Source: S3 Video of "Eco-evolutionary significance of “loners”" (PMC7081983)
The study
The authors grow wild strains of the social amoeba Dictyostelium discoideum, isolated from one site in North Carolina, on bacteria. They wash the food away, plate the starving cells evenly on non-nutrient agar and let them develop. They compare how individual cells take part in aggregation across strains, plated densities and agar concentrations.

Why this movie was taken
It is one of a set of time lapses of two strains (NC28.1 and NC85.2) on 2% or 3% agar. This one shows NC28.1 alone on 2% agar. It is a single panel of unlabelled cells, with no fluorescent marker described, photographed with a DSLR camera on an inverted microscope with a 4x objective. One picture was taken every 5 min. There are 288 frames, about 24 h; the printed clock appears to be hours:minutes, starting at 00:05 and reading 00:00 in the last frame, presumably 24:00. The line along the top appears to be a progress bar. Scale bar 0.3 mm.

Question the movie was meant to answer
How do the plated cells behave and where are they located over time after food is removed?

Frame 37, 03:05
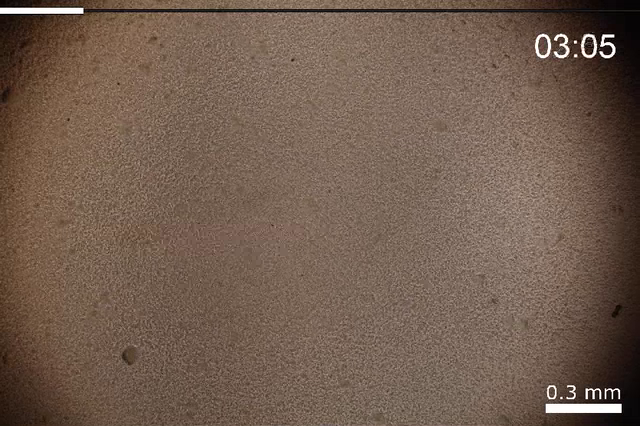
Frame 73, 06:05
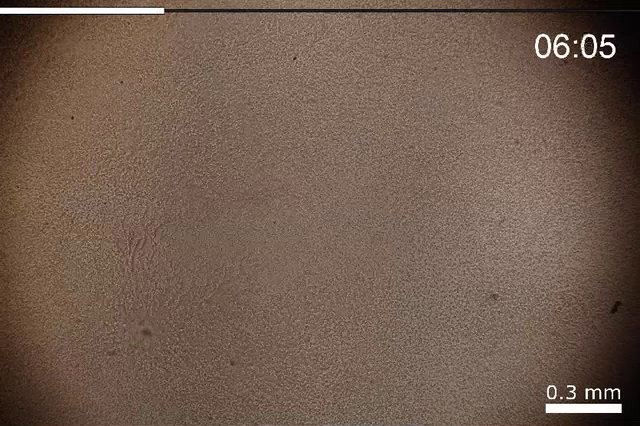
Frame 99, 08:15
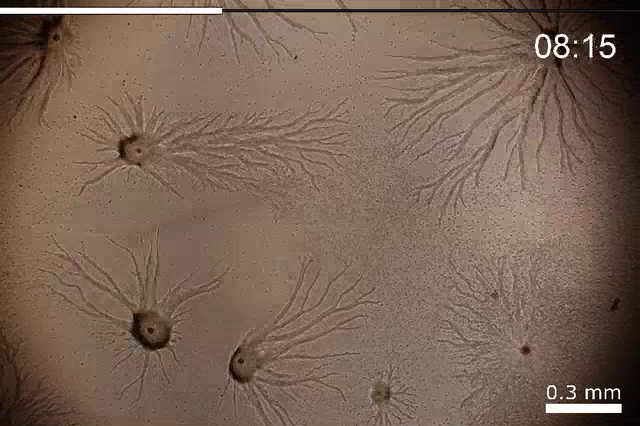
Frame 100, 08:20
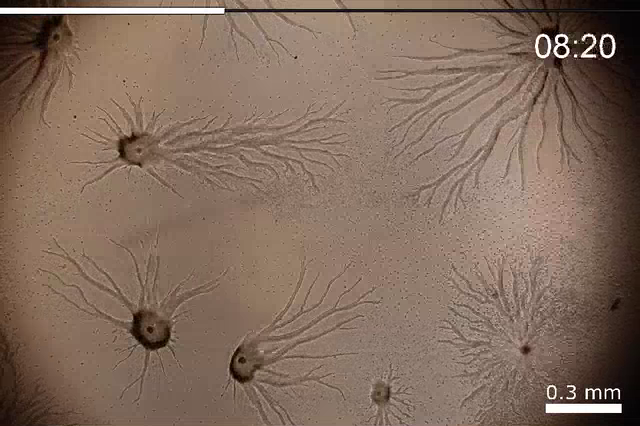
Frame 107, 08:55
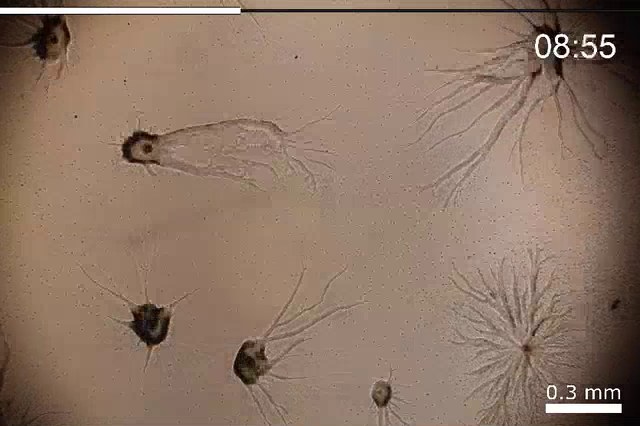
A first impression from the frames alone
The last clump to disperse lies about 0.1 mm from the first signalling centre. Almost all plating clumps are gone by about 02:35–02:45, but one large clump persists and fades only by about 05:05. The first files of cells appear about an hour later and converge on a spot roughly 0.1 mm from where it stood, after allowing for slow drift of the whole picture. A match this close is unlikely to be chance in a field about 2.5 mm wide, although it is a single case and other centres form without such an obvious clump. Possibly cells released late from a dense clump leave a local excess of cells, or sustained contact brings cAMP signalling or secreted density factors to threshold early. The initial clumping left by plating might then help set where territories form.

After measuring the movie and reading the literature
First gathering point formed beside a lingering clump
In one film of starving amoebae, the first place where cells gathered was about a tenth of a millimetre from a clump that was slow to break up, but in the three other films opened the first gathering place had no such clump close by.

Starving amoebae plated on agar first sit in many small clumps, spread into an even lawn, and hours later stream into centres. The first reader saw that one clump lingered and that the first centre appeared beside it, and suggested that leftover clumps help set where territories form.

The suggestion fails its first test. I ranked clumps by survival in four films and asked whether first centres lie near the ten longest-lived ones. One of four does at 150 µm, about what random clumps give (0.85 expected, p=0.64), and none at 100 µm before drift correction. The one match is the film in which the idea arose.

The sighting itself is real. The clump is compact from frame 1, reaches 67 µm at 02:45 as its neighbours melt away, and shrinks to about 23 µm by 05:05, leaving a pale residue. A dark dot is clear nearby by frame 66, and files converge on it within about the next half hour. Four fixed specks drift at most 5 px, which puts the centre about 95 µm from the clump. A random point would be that close to the first centre 0.75% of the time, but the match was chosen after being seen. Nor was the clump uniquely last: one at the left edge outlasted it with no centre within 299 µm.

A weaker link to centres of any rank is possible. In S4 the last clump shrinks to a lasting spot, and a new dot about 50 µm away becomes the second centre. Pooled, 10 of 27 centres lie within 150 µm of a long-lived clump, with 5.7 expected (p=0.018). At 100 µm it is 5 of 27 with 3.0 expected (p=0.16), and with five clumps per film 6 of 27 (p=0.052). The excess comes from later centres (8 of 19), not the first two per film (2 of 8, 1.8 expected). It is lost when S3 is left out, and survival does not correlate with distance in any film.

Cause is untested: cell number, contact and cAMP were not measured. A model already places centres in denser patches (PMC6408547), so the idea is plausible but not new in kind. The source paper calls its plating homogeneous and fixes centre position in its model; the figures viewed show no early clumps. What remains is one suggestive field. Many fields, ranked blind, or deliberately seeded clumps would settle it.

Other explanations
1. Coincidence noticed afterwards (about 0.55). FOR: first centres match in 1 of 4 films, as expected by chance; an unmatched late clump at the left edge of S3; S4's first centre is 961 µm from its last clump and S1's 1888 µm. AGAINST: 0.75-1.3% for the specific S3 match, and the similar S4 sequence.

2. Common cause: a feature of the spot (agar dimple, wetness, dust) both slows dispersal and favours a centre (about 0.1). FOR: the lasting residue at the site; the clump is compact in frame 1. AGAINST: the centre is beside the residue, not on it. Untested.

3. The clump never dispersed and became the centre (about 0.05 for S3). FOR: dark dots appear nearby as it fades. AGAINST: the hub is about 70 µm from the residue. Closer to the truth for one S4 centre, where residue and new dot lie together.

4. Drift or display artefact. Rejected: local drift is at most 5 px against a 24 px separation.

The rest (about 0.3) is the weak bias given as best explanation.

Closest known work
Nearest, opened (passages): PMC6408547, 'Spontaneous center formation in Dictyostelium discoideum', 2019. Simulations in which uneven cell distribution alone makes stable cAMP centres in areas of higher density; it cites an experiment (Ohta et al., not opened) where roughly 13 synchronised cells in 100 x 100 µm made a centre. Same: a local excess of cells sets centre position. Differs: simulation with random unevenness, not plating clumps that dissolve beforehand. What is left as new: one film in which a first centre follows a nearby dissolved clump, with no general rule shown.

PMC2699541 (opened, passages): model in which early target waves start mostly from clusters of oscillatory cells. Differs: developmental timing, no plating clumps.

PMC5396852 (opened, passages): model plus microscopy; chance rises in density start pulsing, and a point source of cAMP shifts the centre. Differs: no early clumps.

PMC6889452 (abstract only): a secreted density-sensing factor; no centre positions in the abstract.

No paper following plating clumps to centres turned up in six searches.

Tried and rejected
First-centre repeat test: 1 of 4 films at 150 µm, 0 of 4 at 100 µm, at chance. First two centres per film: 2 of 8, 1.8 expected. Single last clump to nearest centre: median 225 v 348 µm, p=0.13, with the left-edge clump picked in S3. Rank correlations of survival or contrast with distance: flat. The median test with 10 clumps per film gave p=0.011 and 5 per film p=0.06. Local texture as a density measure was uninformative, and the darkness map showed the residue but no clear surplus at the centre. S3's third centre and a faint nearby clump about 100 µm away are separated by a clear gap. Centre positions and order were picked by eye; pooled tests are not drift-corrected. An earlier version of this report rated the idea higher, before the first-centre test.

